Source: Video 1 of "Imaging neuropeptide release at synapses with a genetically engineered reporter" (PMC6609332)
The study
The authors build genetically encoded reporters intended to show neuropeptide release from dense core vesicles, and test them at the neuromuscular junction of dissected third-instar Drosophila larvae by stimulating the motor nerve electrically.

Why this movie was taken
It is a representative recording of one reporter, NPRR-ANP (rat atrial natriuretic peptide precursor fused to GCaMP6s), expressed only in Type III motor neurons, whose boutons are rich in dense core vesicles and lack synaptic vesicles. The reporter is designed to be dim in the acidic, low-calcium vesicle interior and brighter in the extracellular space. Single panel; colours code raw fluorescence intensity, not different markers. The central nervous system was removed and glutamate added to limit muscle contraction. The protocol is four bursts of 70 Hz stimulation, each 18–20 s, separated by 40–42 s; burst times are not stated for this file. Confocal z-stacks were imaged, with analysis on maximum projections. The printed clock runs from 0 to 268.6 s; many file frames are repeats. No scale bar is visible in the frames supplied.

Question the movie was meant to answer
Does reporter fluorescence in Type III terminals change during and between bursts of nerve stimulation, and if so when and where?

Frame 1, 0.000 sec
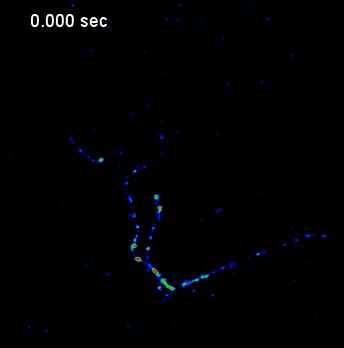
A Type III motor neuron has spread its terminal over a larval body-wall muscle, which is unlabelled and so unseen. Its branches fan out from a thicker stretch as strings of boutons, the swellings where dense core vesicles accumulate. In such neurons, vesicles are packed with peptide in the cell body, shipped down the axon and captured in boutons. With the central nervous system removed, the terminal is cut off from its cell body and must rely on vesicles already in the nerve.

Sustained firing opens calcium channels, and the rise in cytosolic calcium drives vesicles to fuse with the plasma membrane. NPRR-ANP rides inside the vesicles, so fusion should move its GCaMP6s from an acidic, low-calcium lumen to neutral, calcium-rich saline and brighten it. The 70 Hz bursts test whether that happens, and in which boutons.

At time zero the terminal is probably at rest, although burst times are not given. Signal is already patchy: a few boutons near the branch point are brightest, while the outer branches are faint and beaded. This probably reflects uneven reporter stores with residual fluorescence, perhaps plus some reporter already exposed outside. One frame cannot separate reporter amount from release, so these levels serve as each bouton's baseline.

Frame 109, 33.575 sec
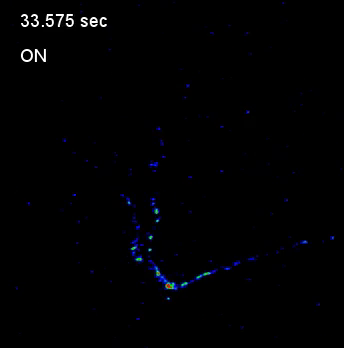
The motor nerve is now being driven: the ON label, absent in the rest period, marks the first burst, so the terminal was indeed at rest at time zero. The burst is at most a few seconds old, and the boutons show no clear rise in NPRR-ANP signal. The thick stretch at the branch point stays brightest, as it was at rest, while the outer branches look broken and faint, probably because the muscle twitches despite the glutamate and shifts them during the z-stack.

Each spike train should already be letting calcium into the boutons, but dense core vesicles generally sit farther from calcium channels than synaptic vesicles do, so their fusion probably needs calcium to build up. Little fusion, or too little exposed reporter to detect, would both fit.

At rest, individual boutons flickered and the brightest spot shifted among neighbours, so one frame is a poor baseline; the whole rest period is the better one.

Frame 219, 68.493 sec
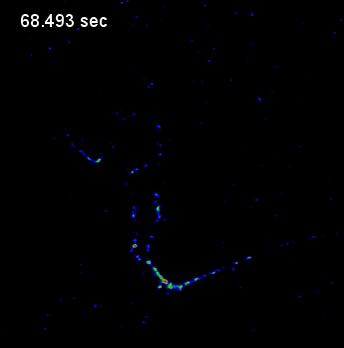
The first burst drew a clear, reversible response from the terminal before firing stopped between 49.7 and 51.0 s. NPRR-ANP summed over the branches left its resting range by 37.6 s, about 7 to 8 s after firing began, and stayed roughly 1.2 to 1.4 times its earlier resting level. It peaked near 1.75 times at 43 s, when the stretch at the branch point, both ascending branches, the neighbouring bouton and the nearer loop were bright together. At rest the whole terminal varied by only about 8%, so this is well beyond flicker of single boutons. The far side branch hardly changed.

A delayed rise shared across branches is what calcium-driven fusion would produce, exposing reporter to the saline, although calcium reaching reporter in unfused vesicles remains an alternative. The signal was back at rest by 49.7 s, with firing still on, so exposed reporter was probably lost faster than new fusion replaced it, or calcium entry weakened.

The muscle also moved, shifting the side branch most at 36 s. But that branch was almost back in place at the 43 s peak, so movement alone does not explain the brightening. By 68.5 s only the branch point and a few boutons stand out, as before stimulation.

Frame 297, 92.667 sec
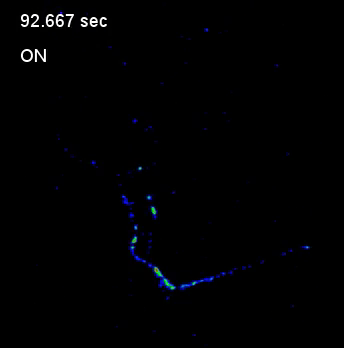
The motor nerve has begun firing again: the second burst started within the last 4 s, after a rest of about 40 s, and NPRR-ANP shows no detectable response yet. The branch point, the base of the ascending branch and a bouton on its neighbour are lit, but no brighter than they were at rest. As in the first burst, fusion may need more calcium build-up, or too little reporter has been exposed to detect. The side branch has already started to shift, so the muscle moves before the boutons brighten.

During the rest, individual boutons brightened in turn, sometimes several in one frame, as at 71 to 75 s, but the terminal as a whole stayed near its resting level and never matched the first burst. Such flicker probably mixes weak signal with vesicles shifting within and between boutons; occasional spontaneous fusion is possible.

The same boutons remain visible, though the resting signal averages about 9% lower than before the first burst. It was already slipping before any stimulation, so bleaching probably contributes, and depletion of peptide cannot be judged because intact vesicles are designed to be dim.

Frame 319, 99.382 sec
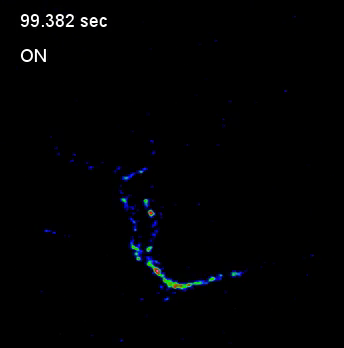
The terminal is responding to the second burst: NPRR-ANP brightens at the branch point and along the ascending branch by 95 s, roughly 4 to 7 s after firing began, and stays above its 92 to 94 s level. At 99 s the response spreads, with the summed signal at nearly twice its resting level, the bouton on the neighbouring branch at its brightest so far and the near part of the long side branch lit up.

The lag, similar to that in the first burst, fits dense core vesicles that fuse only after calcium has accumulated, exposing reporter to neutral, calcium-rich saline. A direct report of cytosolic calcium would probably rise sooner: in type I boutons calcium climbs quickly during an 80 Hz train (PMC4282566). Slow calcium entry into unfused vesicles remains possible. The response is uneven, with the outer arc still faint, probably because boutons differ in vesicle stores or release readiness.

The muscle is moving too. The side branch swings from 93 s, is farthest from its resting place at 95 to 97 s and is returning at 99 s, leaving the bend rounded. It did not brighten while most displaced, so its brightening at 99 s is not simply movement.

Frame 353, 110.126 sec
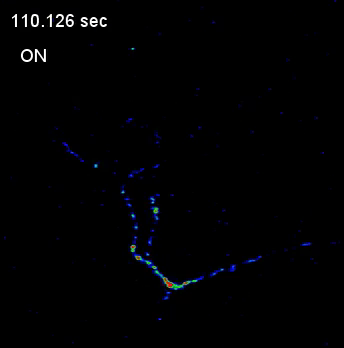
The terminal sustains its response to the second burst, strongest early and weaker but still present at the end. NPRR-ANP stays high from about 99 to 106 s and peaks at 102 s, at about twice the resting level, 12 to 13 s into firing. The branch point is then broad and bright and both ascending branches show more continuous signal. By 107 to 110 s the bright stretch has thinned to separate boutons, although the base of the ascending branch reaches its brightest at 109 s and the whole terminal remains above rest. The bouton on the neighbouring branch rises and falls within this period, so its changes are harder to tell from flicker.

An early peak, as in the first burst, would fit fusion of a limited set of release-ready vesicles, after which exposed reporter diffuses away or re-acidifies faster than new fusion replaces it. Falling calcium entry or a focus shift could also contribute.

The side branch drifts back toward its resting position, nearly reaching it by 103 s. It dims at 101 s but is as bright at 102 s as it was at 99 s, with less displacement, so it was probably responding rather than only moving.

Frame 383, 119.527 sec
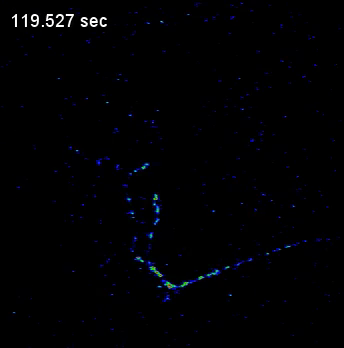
The second burst has ended, between 110.1 and 111.5 s, and the terminal is back at its flickering resting state almost at once. NPRR-ANP summed over the branches is already at rest in the first frame after firing, and afterwards boutons change independently. The bend recovers slightly at 113 s, the bouton on the neighbouring branch brightens at 114 s and then dims, and the base of the ascending branch brightens at 115 s and fades again.

With firing stopped, calcium entry should cease and fusion should slow. Loss within about a second would suit reporter diffusing out of narrow boutons, and any retained in resealed vesicles can re-acidify. It equally suits falling calcium around unfused vesicles: in type I boutons cytosolic calcium recovers with a time constant near 0.15 s after a brief 80 Hz train (PMC4282566), though Type III boutons may differ. The isolated later brightenings could include late fusion but look like resting flicker.

The long side branch looks more continuous at 119.5 s, but speckle has risen to three to four times its usual level across the whole field, including outside the neuron, so this is weak evidence for release after the burst.

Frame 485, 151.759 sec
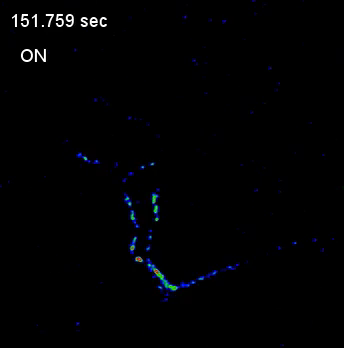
The terminal is already responding to the third burst, which began between 149.1 and 150.4 s, no more than 3 s before this frame. NPRR-ANP is about 1.5 times its resting level summed over the branches, outside the range seen at rest. Boutons of both ascending branches, the base of one of them and the stretch above the bend are brighter together, while the long side branch does not rise. At the first two onsets no rise was visible this early.

Earlier firing may have left vesicles closer to fusion, through priming, recruitment or residual calcium. A response this early would also fit calcium reaching reporter in unfused vesicles. The bend and base showed peaks at 146.4 s, before stimulation, but the terminal as a whole was at its resting level then and dimmer still at 149 s, so flicker is an unlikely explanation.

During the rest, the terminal flickered without a sustained trend, and the same boutons stayed visible. Resting signal averages about 16% below the first rest, probably mostly bleaching because it was falling before any stimulation. The side branch's continuity at 119.5 s disappeared with the field-wide speckle, so it was probably noise rather than late release.

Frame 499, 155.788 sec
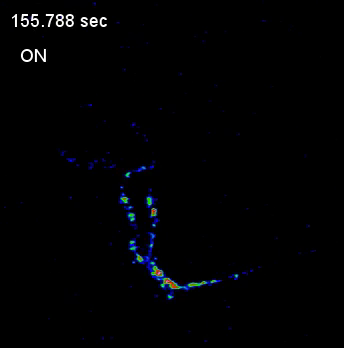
The terminal's response to the third burst, now about 5 to 7 s old, is building, and it is stronger at this age than the second. NPRR-ANP summed over the branches climbs from about 1.5 to 2.2 times rest between 152 and 156 s. The bend and the near part of the long side branch join by 153 s and are brighter still at 156 s. The main bouton on the neighbouring branch is strongly lit by 154 s, and the base of the ascending branch stays above its resting level throughout.

Sustained rises, staggered between boutons, fit calcium building up until dense core vesicles fuse and expose reporter to the saline. The onset is quicker than in the first two bursts, which would suit vesicles primed by earlier firing, but calcium reaching reporter in unfused vesicles could also be fast. The outer branches remain mostly faint.

The side branch starts to swing at 154 s and is farthest displaced at 156 s, when the bend is rounded. Muscle movement may therefore broaden the signal there but does not explain the earlier rise.

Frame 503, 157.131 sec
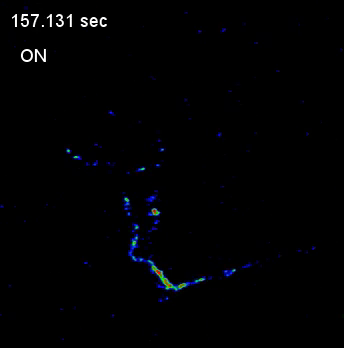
The terminal holds its response to the third burst, now about 7 to 8 s old, but in fewer places and at about 1.6 times rest, down from 2.2. NPRR-ANP stays high along the stretch above the bend and in the bouton on the neighbouring branch, which has been bright since 154 s. The side branch is lit only close to the bend and has otherwise fallen back to about its resting level. The base of the ascending branch is thinner but still above rest.

The bend is sharp again within 1.3 s, and the stretch above it has narrowed. The 156 s breadth was therefore probably partly muscle movement, perhaps a small contraction that glutamate did not block, as in the second burst.

Signal that survives this shape change is better evidence for reporter exposed by continuing fusion, although calcium reaching unfused vesicles remains possible. Two outer boutons brighten slightly, but one frame cannot distinguish recruitment from flicker.

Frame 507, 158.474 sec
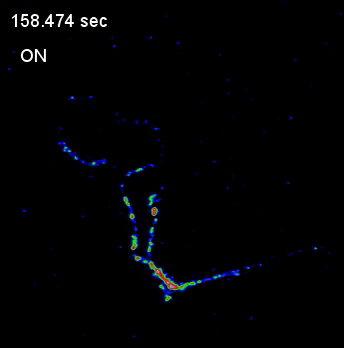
The terminal's response to the third burst, now about 8 to 9 s old, spreads to nearly every branch and jumps to almost three times the resting level. NPRR-ANP reaches a higher level at the bend and along the stretch above it. Separate boutons light up along both ascending branches, the side branch becomes more continuous, and a short spur below the bend and the outer arc appear more clearly. Speckle far from the neuron stays within its usual range, so this is not the field-wide noise seen at 119.5 s.

Continued firing has probably raised calcium enough for vesicles to fuse in less responsive boutons too, exposing more reporter to the saline. But so many branches rising together within 1.3 s could also reflect calcium reaching reporter in unfused vesicles, or the terminal returning to focus after the movement around 156 s. Persistence will help tell.

The base of the ascending branch is strongly bright again, so its fade at 157 s may have been partly movement.

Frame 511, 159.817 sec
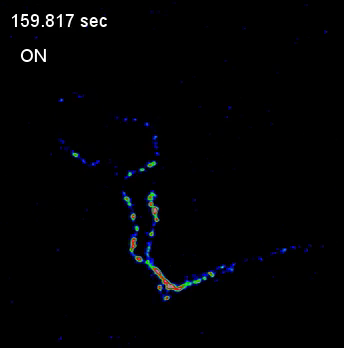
The terminal's response to the third burst, now about 9 to 11 s old, reaches about 3.3 times the resting level, the highest so far, so the spread at 158 s was not a one-frame flicker. NPRR-ANP climbs in the bouton on the neighbouring branch and in those directly beside it, at the base of the other ascending branch, and in two boutons of the short spur. The bend holds its high level, and the bright signal now reaches into the start of the side branch.

Continued firing is probably sustaining calcium entry, so fusion exposes reporter faster than it is lost by diffusion or re-acidification. The gain is mostly in boutons, while the thin links between them stay dim. This fits where dense core vesicles are stored, but calcium reaching reporter in unfused vesicles would look the same.

The outer arc dims, though it stays well above rest, while the nearer loop gains signal, so a simple return to focus across the terminal is less likely. The side branch is back close to its resting position at this peak, which also argues against movement as the cause.

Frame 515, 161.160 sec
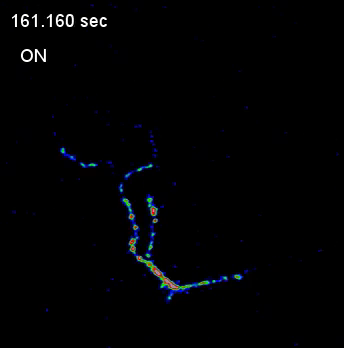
The terminal holds its response to the third burst, now about 11 to 12 s old, but the gain has levelled off at about three times rest and shifted between boutons. NPRR-ANP stays high along the stretch above the bend and extends toward the base of the ascending branch, where two boutons remain bright. That branch reaches its strongest signal as one bouton farther along brightens, and the outer arc rises again, while the boutons flanking the main bouton on the neighbouring branch dim.

A plateau would fit fusion roughly balancing loss of exposed reporter by diffusion or re-acidification, with boutons peaking at different times. Sustained calcium around reporter in unfused vesicles could also plateau.

The side branch has swung closer to the bend's level and narrowed near its start, so the muscle moved again and some local changes may be focus or position. The short spur's signal has halved but is still above rest after two bright frames, so it was probably recruited briefly rather than flickering.

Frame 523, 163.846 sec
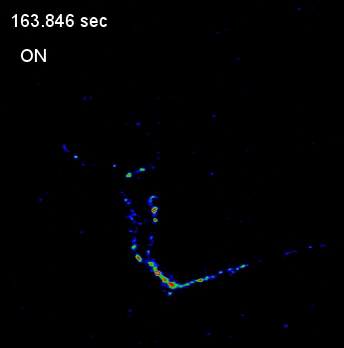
The terminal's response to the third burst is now fading while the nerve is still being driven, about 13 to 15 s after onset. NPRR-ANP summed over the branches falls from about three times rest to two by 162.5 s and 1.8 by now. The stretch above the bend drops, then breaks into separate boutons. Most boutons of the ascending branch lose signal over the same two steps, although the one at its base persists. The main bouton on the neighbouring branch dims but remains bright, so the decline is uneven.

The first and second bursts also peaked before firing stopped. Repetition makes a limited release-ready vesicle pool more plausible, with exposed reporter diffusing away or re-acidifying faster than fusion replaces it. Weakening calcium entry, or failure of some spikes to invade the branches at 70 Hz, would also fit, including if the reporter senses calcium in unfused vesicles.

The side branch straightens toward its resting position as the signal falls, so movement or focus may exaggerate the drop. But it was just as close to rest at the brightest frame, 159.8 s. The plateau I inferred at 161 s was probably just the peak.

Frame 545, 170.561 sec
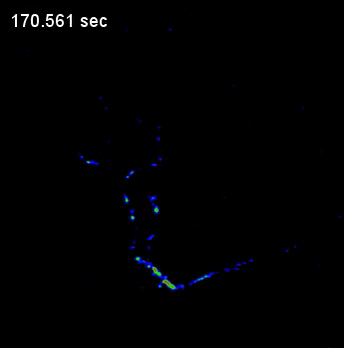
The terminal's response to the third burst drains away mostly while the nerve is still firing, and is gone in the first frame after firing stops, between 169.2 and 170.6 s. NPRR-ANP falls to about 1.4 times rest by 166.5 s, recovers for one frame at 167.9 s to about 1.8, at the bend, the base of the ascending branch and boutons of both ascending branches, then drops to about 1.3 at 169.2 s, with the stimulus still on. After the burst the summed signal is back at rest. The base bouton and main neighbouring bouton are dim, and only two segments of the stretch above the bend stand out.

A decline during continued firing fits fusion that slows as release-ready vesicles run low, with exposed reporter diffusing away or being re-acidified in resealed vesicles. The partial rebound shows that the pool was not simply exhausted, and probably reflects a few more vesicles fusing or a brief change in focus. Weakening calcium entry, or spikes failing to invade the branches, would also fit. Because most of the fall came before the last spikes, the final step says little about how fast calcium clears.

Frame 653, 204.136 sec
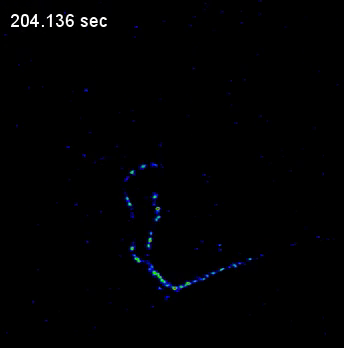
The terminal has rested since the third burst, and NPRR-ANP has stayed at its resting level since the first frame after firing. The two segments above the bend have shrunk to smaller peaks by 175.9 s, two boutons at the base of the ascending branch are bright then, and afterwards boutons flicker without a shared trend. With calcium entry stopped, exposed reporter has probably diffused away or been re-acidified, although calcium clearing from unfused vesicles would also leave this picture.

The side branch, the nearer loop and the lower part of the neighbouring branch look fuller at 204 s. Speckle outside the neuron is not raised, but the change is scattered, lasts one frame and leaves the summed signal only about 10% above its resting average, so it is probably flicker; occasional spontaneous fusion is possible.

Most of the same boutons remain visible after three bursts. Resting signal averages about a fifth lower than in the first rest. Because the slide began before any stimulation and continued within rests, bleaching is the likelier main cause, and dim intact vesicles could hide some depletion.

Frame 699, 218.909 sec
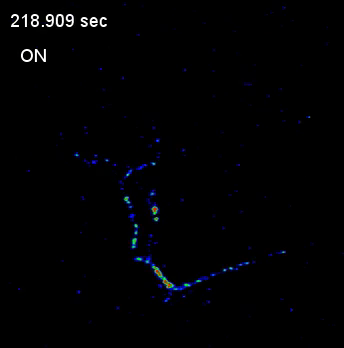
The terminal is responding to its fourth burst, which began between 209.5 and 210.9 s and is now about 8 to 9 s old. Vesicles therefore still seem able to fuse after three bursts, without resupply from the cell body. At 213.5 s NPRR-ANP reaches about 1.8 times its resting level, bright at the bend, along the stretch above it, at the base of the ascending branch and in two boutons of the neighbouring branch. It falls almost back to rest at 214.9 s, when even the stretch above the bend is dim, and from 216 s holds near 1.6 times. The side branch peaks near 216 s and then fades, while the stretch and the main neighbouring bouton recover. Such staggering would suit boutons that differ in calcium build-up or release readiness, though calcium around unfused vesicles could do the same.

The bend was already bright at 206.8 s and the base bouton at 209.5 s, within the resting range, so persistence across several boutons is better evidence than onset speed. The short spur is modestly brighter in several frames. The side branch sits slightly low again, so movement may contribute, but less than in earlier bursts.

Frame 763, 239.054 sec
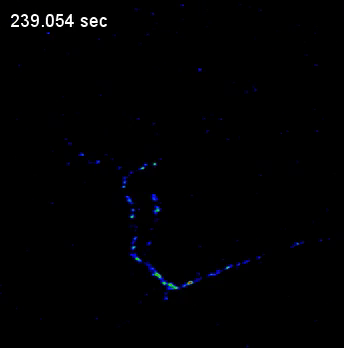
The terminal holds a plateau through the fourth burst, flares once near its end, then returns to rest within a few seconds of the last spikes, between 229.7 and 231.0 s. NPRR-ANP runs at about 1.5 to 2 times rest from 220 to 227 s. At 228.3 s, about 18 s into firing, it jumps to about 2.7 times, at the bend, the stretch above it, the base of the ascending branch and the main neighbouring bouton, with the nearer loop, outer arc and short spur too. Speckle outside the neuron rises much less.

A plateau suggests that fusion keeps pace with the loss of exposed reporter, unlike the early peaks of the first three bursts. The flare may mean enough calcium has built up for less responsive boutons to release. But it lasts one frame and is back to about 1.7 times at 229.7 s with firing still on, so a focus change could exaggerate it.

Signal stays about 1.4 times rest at 231.0 and 232.3 s and reaches rest by 234 s, a longer tail than after earlier bursts. Reporter diffusing away or re-acidifying in resealed vesicles could explain it, as could calcium clearing slowly from around unfused vesicles.

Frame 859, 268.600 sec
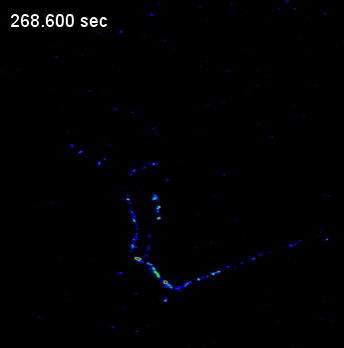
The terminal rests after its fourth burst, and the movie ends with flicker rather than a sustained new response. NPRR-ANP peaks at different boutons in turn: the stretch above the bend and near side branch at 243 s, the bend at 258 s, then the base of the ascending branch, the bend and the main neighbouring bouton at 263 s. By 268.6 s the bend and neighbouring bouton have dimmed, while the base area stays bright. These peaks do not add up to a response: the summed signal stays at or slightly below its resting average. With firing stopped, they probably reflect weak signal and vesicles shifting within boutons; occasional spontaneous fusion is possible.

The same boutons remain visible after four bursts. Resting signal is about a fifth lower than at the start, but it levelled off after the third burst and did not step down with the fourth, so bleaching is likelier than loss of peptide, and dim intact vesicles could hide depletion.

Across the movie, every burst brightened the terminal, most strongly the third, as calcium-driven vesicle fusion predicts, but the recording alone cannot exclude calcium reaching reporter in unfused vesicles.

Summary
A Type III motor neuron stores peptide in dense core vesicles in its boutons. Spikes admit calcium, which drives vesicle fusion. NPRR-ANP should brighten as fusion moves it from acidic lumen to saline, then fade as it diffuses away or re-acidifies in resealed vesicles.

At rest single boutons flickered, but the whole terminal varied by only about 8%. All four bursts brightened it. Relative to the preceding rest, summed signal estimated from the colour scale averaged about 1.2, 1.4, 1.9 and 1.7 times across the bursts. The first (about 30–50 s) rose by 37.6 s and peaked at 43 s. The second (89–111 s) rose by 95 s and peaked at 102 s. The third (150–170 s) rose within 3 s, spread to most branches at 158–161 s and had mostly faded before firing stopped. The fourth (210–230 s) held a plateau with a one-frame flare at 228.3 s. The cut-off terminal thus kept responding without resupply from its cell body.

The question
Yes. NPRR-ANP rises during every burst, about 5–8 s after onset in the first two and within about 3 s in the third and fourth. The bend, the stretch above it, both ascending branches and the near side branch take part repeatedly; the outer arc joins mainly in the third and late fourth, and the far side branch changes little. Frames at 43, 102, 159.8 and 228.3 s show peaks; 51, 111.5, 170.6 and 234 s show return to rest. Between bursts there is no sustained, shared rise. The muscle moves during bursts, but the side branch is back near its resting place at most peaks, so movement does not explain the brightening. Resting signal falls by about a fifth over the movie, from before the first burst, probably mainly bleaching. The movie shows activity-linked brightening, but cannot by itself distinguish fusion from calcium reaching reporter in unfused vesicles.

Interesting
1. The response grew over the first three bursts and began sooner, then was smaller in the fourth. Earlier firing may prime or recruit vesicles, or leave residual calcium. Moderate confidence in the pattern, low in the cause, from one terminal. Test: vary burst number and rest length across many larvae, alongside a cytosolic calcium reporter.

2. In the first three bursts the signal peaked about 9–13 s in and declined while firing continued; the fourth held up. A release-ready pool may run low and be refilled more slowly than it is used, or spikes may fail to invade the terminal. Moderate confidence in the decline, low in the cause. Test: record calcium and reporter together during one long train.

3. Signal returned to rest within about 1.5 s of the last spikes, or 4 s after the fourth burst. In type I boutons cytosolic calcium recovers in a fraction of a second (PMC4282566), so calcium sensing by unfused vesicles must be taken seriously. In type Ib boutons activity-opened fusion pores barely pass probes of about 53 kDa (PMC10357034), and GCaMP6s alone is about 50 kDa, so the reporter might brighten inside a fused vesicle and dim on resealing rather than escape. Low confidence, since Type III pores and calcium are unmeasured here. Test: block fusion with tetanus toxin light chain, if effective in these neurons, and quench extracellular reporter with acid after a burst.

